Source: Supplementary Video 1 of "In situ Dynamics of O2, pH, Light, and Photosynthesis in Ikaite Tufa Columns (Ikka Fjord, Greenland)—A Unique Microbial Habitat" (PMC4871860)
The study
The authors examine submarine columns of ikaite, a hydrated calcium carbonate that forms where alkaline spring water meets cold seawater. Divers measure pH, oxygen, light, temperature and chlorophyll fluorescence in the outer column, and samples from its coloured zones are sequenced to identify the phototrophs.

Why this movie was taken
It is a microscopic observation of fresh ikaite, a natural sample rather than a culture or a mutant. The caption says it shows ikaite crystals with pennate diatoms. It is a single colour view; no stain or fluorescent marker is mentioned, so colours are presumably natural. The paper's still images were taken with a digital SLR camera on a microscope with 5x and 20x objectives; whether the movie used the same set-up is not stated. There is no clock or scale bar, and frame interval, magnification and any handling of the sample during filming are not given.

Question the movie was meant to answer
What does fresh ikaite with its microbes look like up close, and how are crystals, cells and whatever lies between them arranged, and do they move relative to one another?

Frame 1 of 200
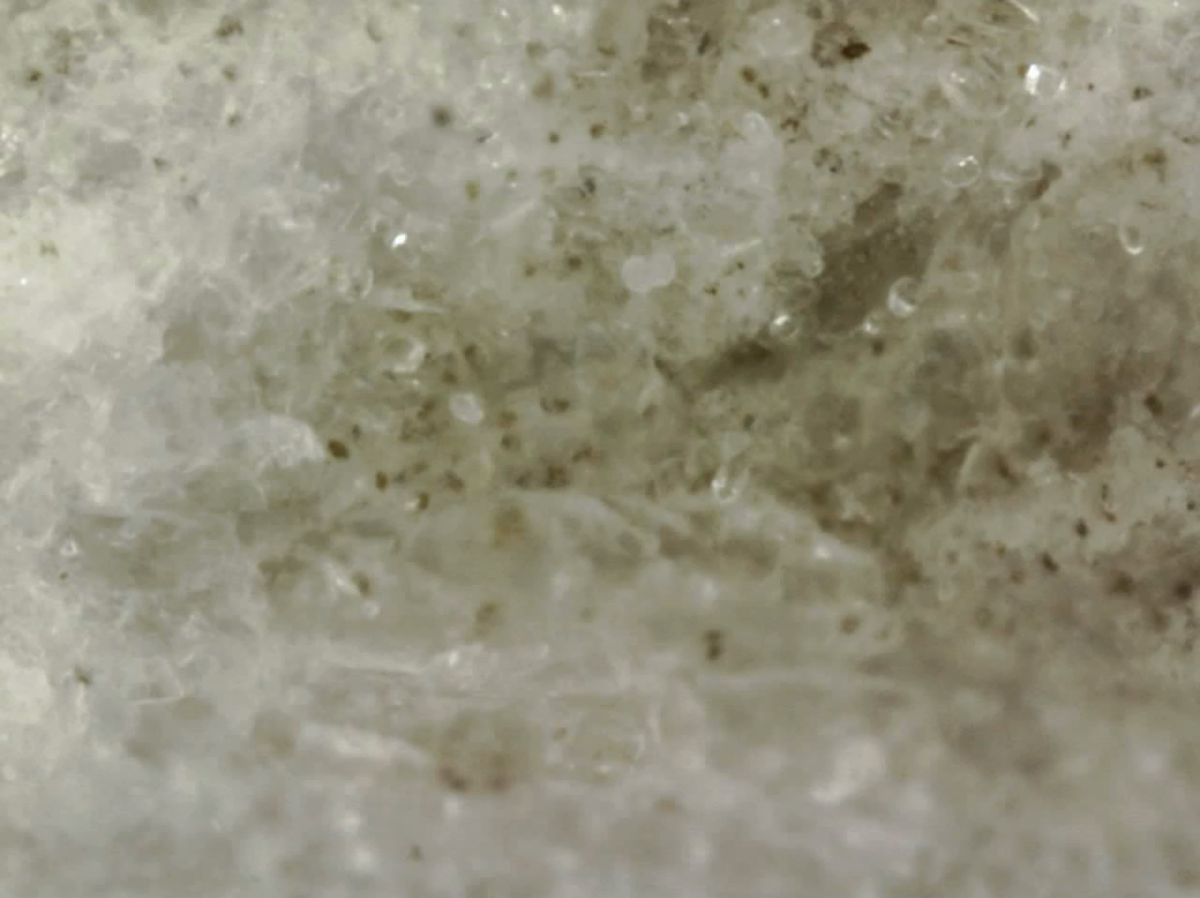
Fresh ikaite is a porous mineral framework that houses microbes. Hydrated calcium carbonate precipitates where calcium-bearing cold seawater meets alkaline, carbonate-rich spring water, and the translucent crystals leave wet spaces between them. Because the crystals scatter and transmit light, phototrophs can probably photosynthesise inside the column wall, sheltered from grazers and abrasion but exposed to steep pH and oxygen gradients. Pennate diatoms, named in the caption, live in silica shells and harvest light with chlorophyll and fucoxanthin. In other habitats, those with a raphe glide by secreting adhesive polymers, which can also bind cells to grains. The movie can show whether cells here move independently, stay attached, or travel with fluid or loose material.

At the start, pale crystalline material forms most of the surface, and small pigmented bodies are scattered through it, densest around the central hollow and its crevices. Many are probably diatoms or small clusters of them, although shell detail is not resolved and some could be mineral or detrital grains. The diffuse pigmentation between crystals suggests further phototrophs or organic film below the surface. Clear rounded bodies could be crystals, droplets or bubbles. One frame cannot reveal motility, attachment or flow.

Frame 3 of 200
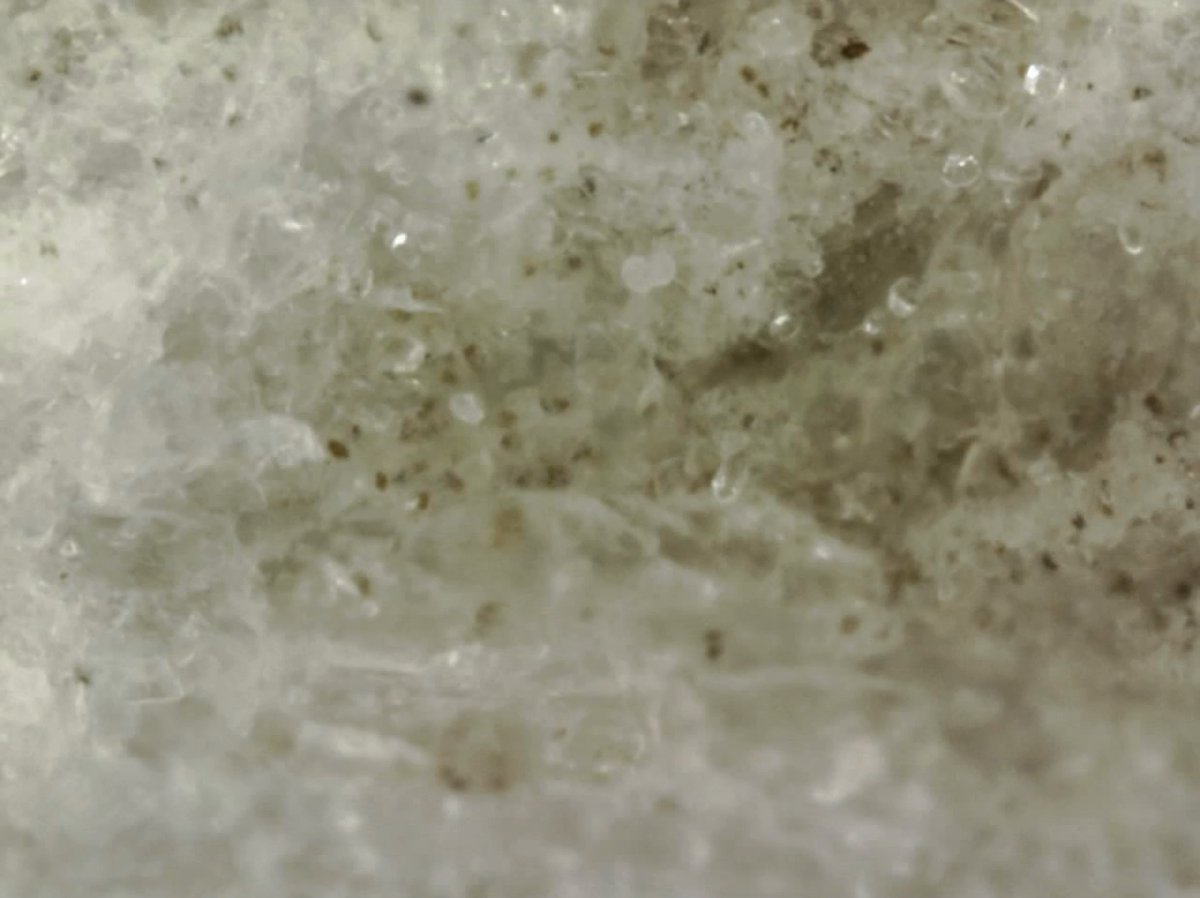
The water over the ikaite is moving and carries loose bodies, while the mineral framework stays fixed. A dark, rounded body travels away from the central hollow by about four-fifths of its width per frame, and a fainter, elongated pigmented body nearer the hollow moves beside it in the same direction and by the same distance. The crystals between them keep their positions, so this is not a stage movement. Two bodies moving alike fit drift in one current better than two protists swimming separately.

Raphe gliding fits less well, since it follows the cell's long axis on a surface, and the elongated body travels obliquely to its length. Some attached material yields as well: across the hollow, a pale patch carrying several pigmented bodies slides by about a third of the dark body's width, and one small pigmented body near the drifters shifts slightly. These are probably loosely anchored. The other pigmented bodies are probably stuck to crystals, trapped in pores or held by secreted polymers, and show no gliding over this brief interval.

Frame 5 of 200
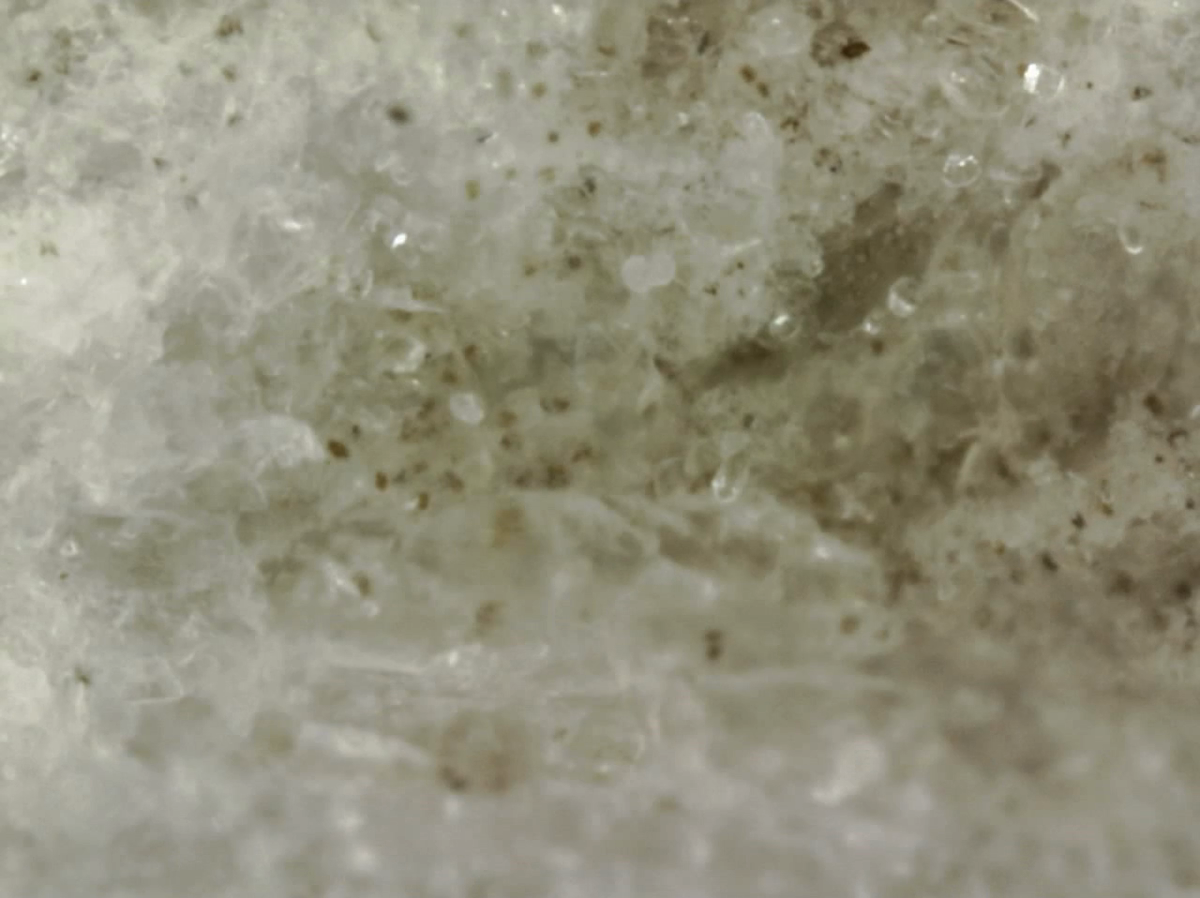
Water over the ikaite is probably carrying loose material in a shared current that is already changing direction. The dark body keeps moving away from the central hollow but bends toward the lower crystals, and the elongated pigmented body nearer the hollow bends at the same moment and over almost the same distance. That second body has separated from a fixed spot it had overlapped, while neighbouring crystals keep their places. Two bodies turning together strengthen the case for drift over independent swimming. The dark body slows slightly, to about two-thirds to three-quarters of its width per frame.

The drifters could be detached diatoms, small clumps or mineral grains. The elongated one, roughly three times as long as wide, has the proportions of a pennate diatom, but no shell is resolved. It keeps its orientation as it is carried partly sideways, which diatom gliding would not produce. What drives the water is unknown: drainage, evaporation or handling could all do it. Most fixed bodies beside this flow are evidently attached or sheltered from it.

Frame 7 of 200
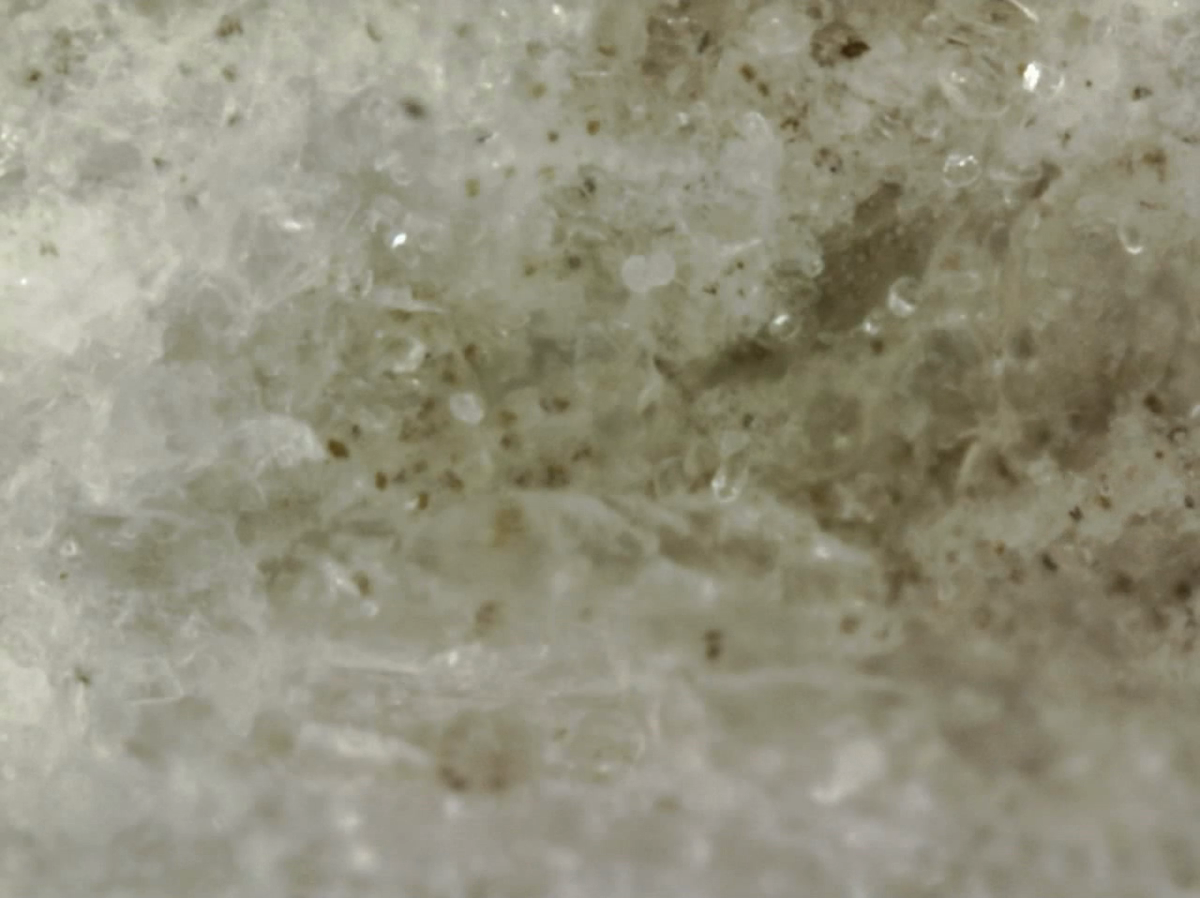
The water over the ikaite is probably sloshing or eddying and not flowing steadily in one direction. The dark body stops its outward run, shifts sideways by about half its width, then turns back toward the central hollow by about one width in the last step. The elongated companion makes the same turn in the same frames and closes again on the fixed spot it had left. Separate swimmers would be unlikely to turn together, so this favours passive transport.

The disturbance also reaches attached material. The pale patch across the hollow, with its pigmented bodies, is pushed a further third or so of the dark body's width, and the small loosely held body near the drifters shifts in the same interval. They move much less than the drifters, as anchored material would. Vibration, handling or a disturbed water film could make the flow reverse; nothing here tells them apart. The dark body softens and lengthens slightly, from faster motion, tilting or a change of depth. The crystals and most pigmented bodies stay put.

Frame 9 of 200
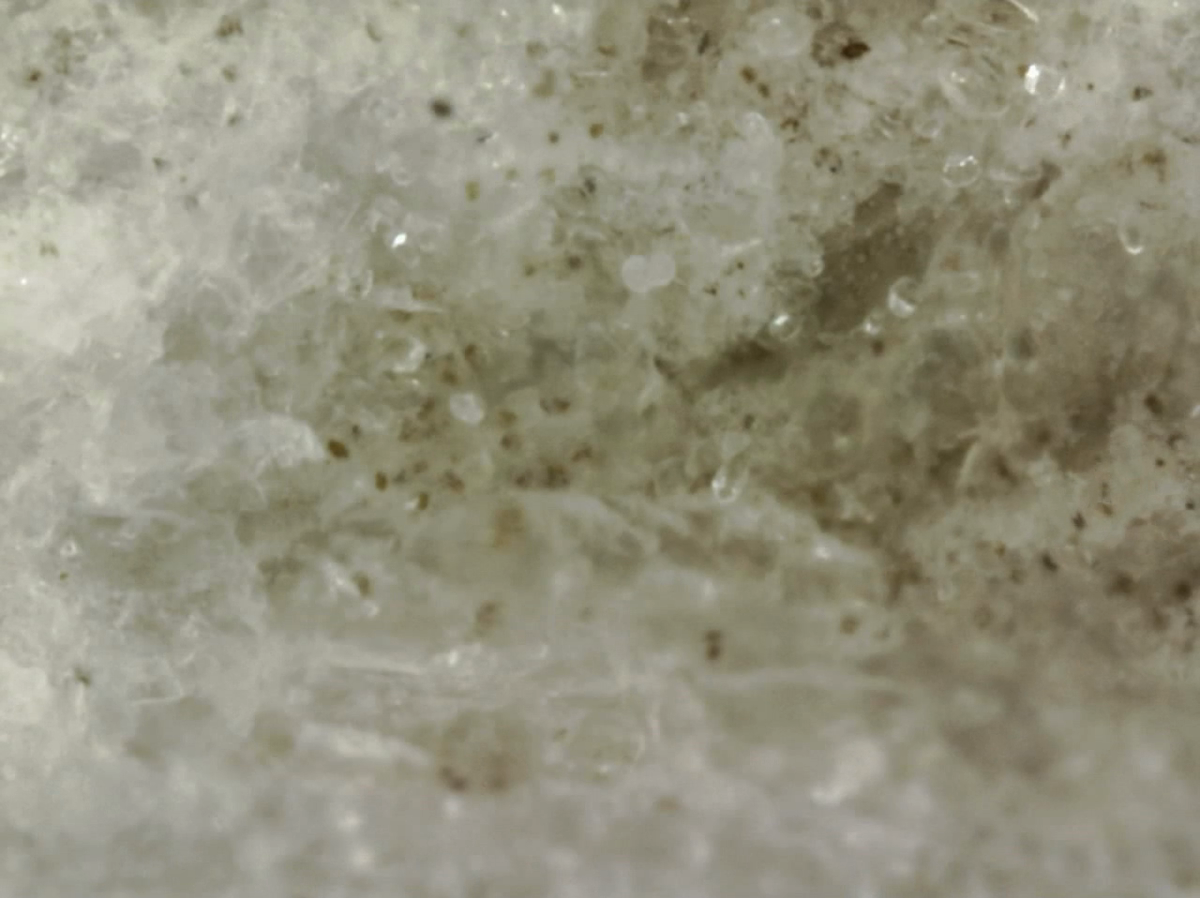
The water over the ikaite swings back toward the central hollow, completing one back-and-forth cycle in about nine frames. The dark body holds still for one frame, then moves about one and a third of its widths toward the hollow, ending only half a width from where it began. It also becomes darker and more compact, probably because it returns toward the focal plane or blurs less, since it does not visibly divide or change shape in any other way. The pause is probably a repeated video frame, so it is no evidence for pulsed flow or for a protist swimming in bursts.

The elongated companion merges again with the fixed spot it had left. The pale patch across the hollow and the small loosely held body swing back too, by distances that nearly undo their earlier shift. Such recovery fits attached material pulled by moving water and restored by a flexible anchor, perhaps secreted polymer, which is not visible. The mineral framework and most pigmented bodies stay put, and none shows clear gliding.

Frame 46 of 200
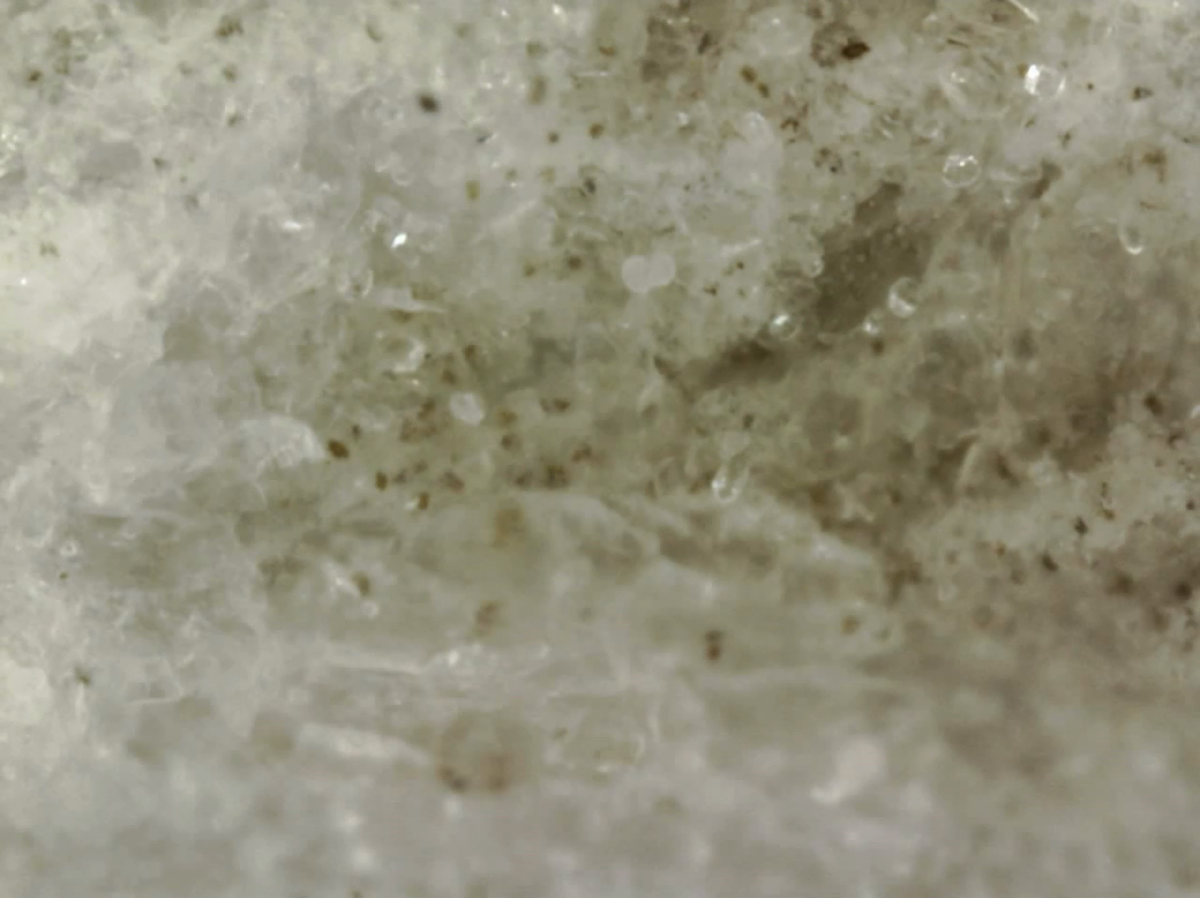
The water over the ikaite keeps rocking back and forth, and the rocking is dying down. Since frame 9 the dark body has swung to and fro about every nine frames, and its sideways swing has shrunk from more than two of its widths to about one and a quarter. Its latest loop runs outward from the central hollow, then toward the lower crystals, then back. It is now about two-thirds of a body width from its frame 9 position, so there is little net transport so far. A regular, fading swing fits water or a sample ringing after a knock better than swimming.

Other material supports this. The elongated companion swings with the dark body, and a faint pale body now visible at the hollow's rim swings in the same direction but about twice as far, so the moving material is not one rigid layer. The pale patch across the hollow rocks to the same rhythm, alternately covering and exposing a crescent-shaped dark body at its edge, and returns to the same place each time. It is probably hinged or tethered. The crystals and most pigmented bodies hold firm, with no resolvable diatom gliding.

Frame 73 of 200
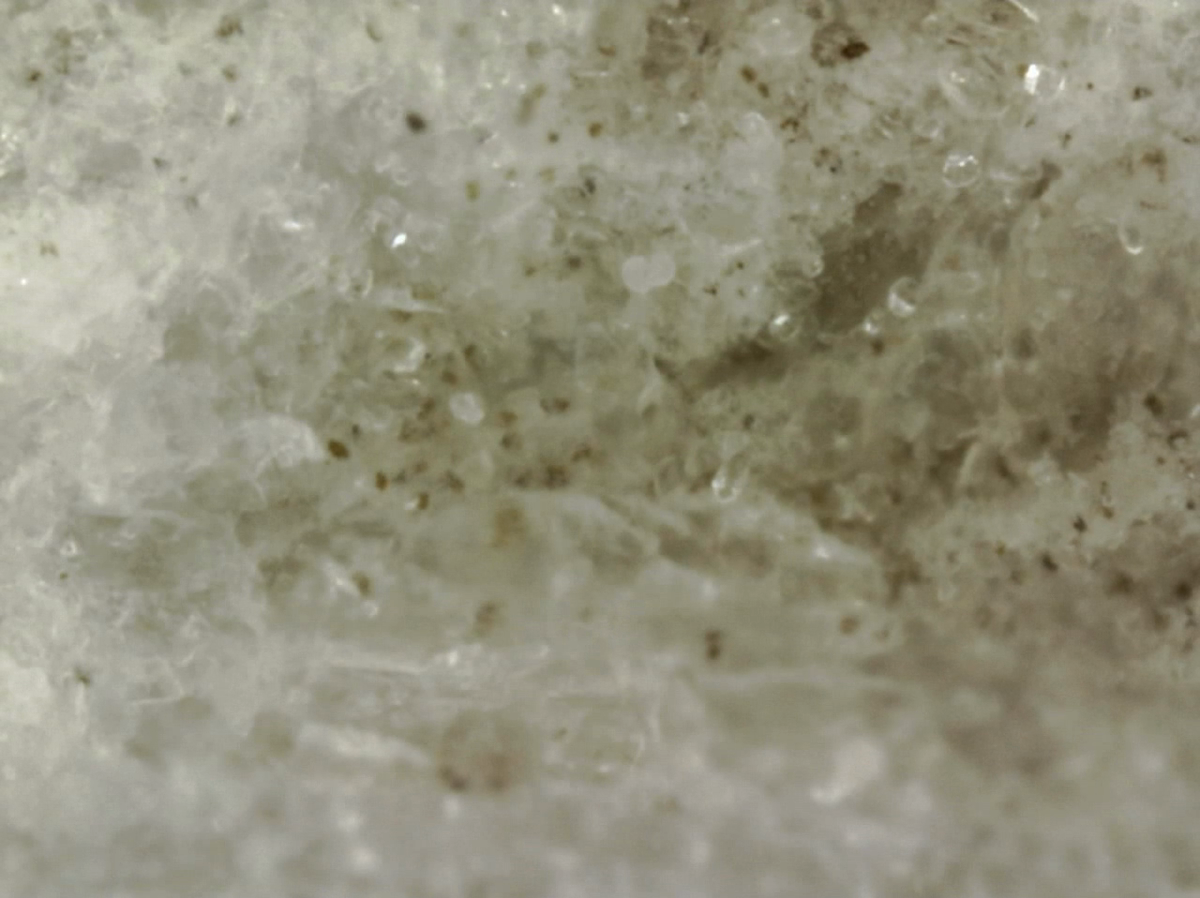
The rocking of the water fades to its weakest so far, while loose bodies begin to creep toward the lower crystals. The dark body's swings are now less than one of its widths, and its position averaged over a cycle has moved about nine-tenths of a width since frame 46. Its latest movement takes it slightly outward, through a near pause, then back toward the hollow and the lower crystals. The elongated companion shifts by almost the same amount. The pale body in the hollow shifts the same way but about one and a half times as far.

Unequal travel argues against a single gel, film or layer of dirt on the optics carrying everything. Water moving at different speeds at different depths fits better, with the dark body and companion probably lying in the same layer. The pale patch across the hollow now rocks only about a fifth of the dark body's width, as expected if moving water drives it. The crystal framework and most pigmented bodies hold their arrangement, with no recognisable diatom gliding or new colonisation.

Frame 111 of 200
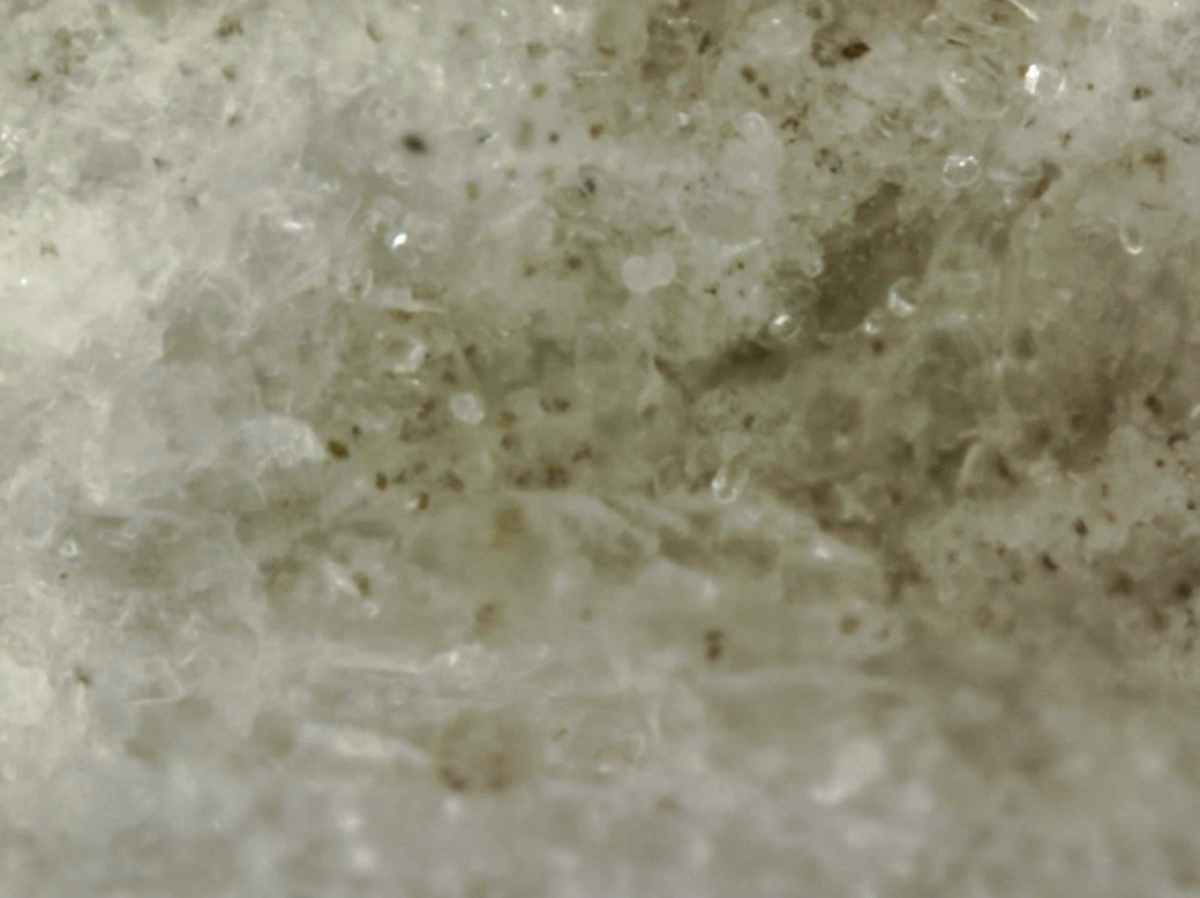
A new disturbance sets the water rocking again, on top of a slow drift toward the lower crystals. From about frame 88 the pale patch across the hollow swings by about half the dark body's width, more than twice its swing before, and more quickly, every four to seven frames. The dark body and elongated companion swing at the same times, about one body width across. An abrupt restart points to an outside push, such as vibration or handling, and not to any activity of the cells.

Averaged over a cycle, the dark body has advanced about one width toward the lower crystals since frame 73, continuing in the same direction as before, so net drift is now likely. The companion keeps almost constant spacing and lies clear of the fixed spot it had overlapped. The pale body in the hollow drifts the same way but further, and swings about twice as widely. Drifting material at more than one speed fits loose particles in moving water better than one gel or debris on the optics. The crystals and other pigmented bodies keep their arrangement, with no visible diatom gliding.

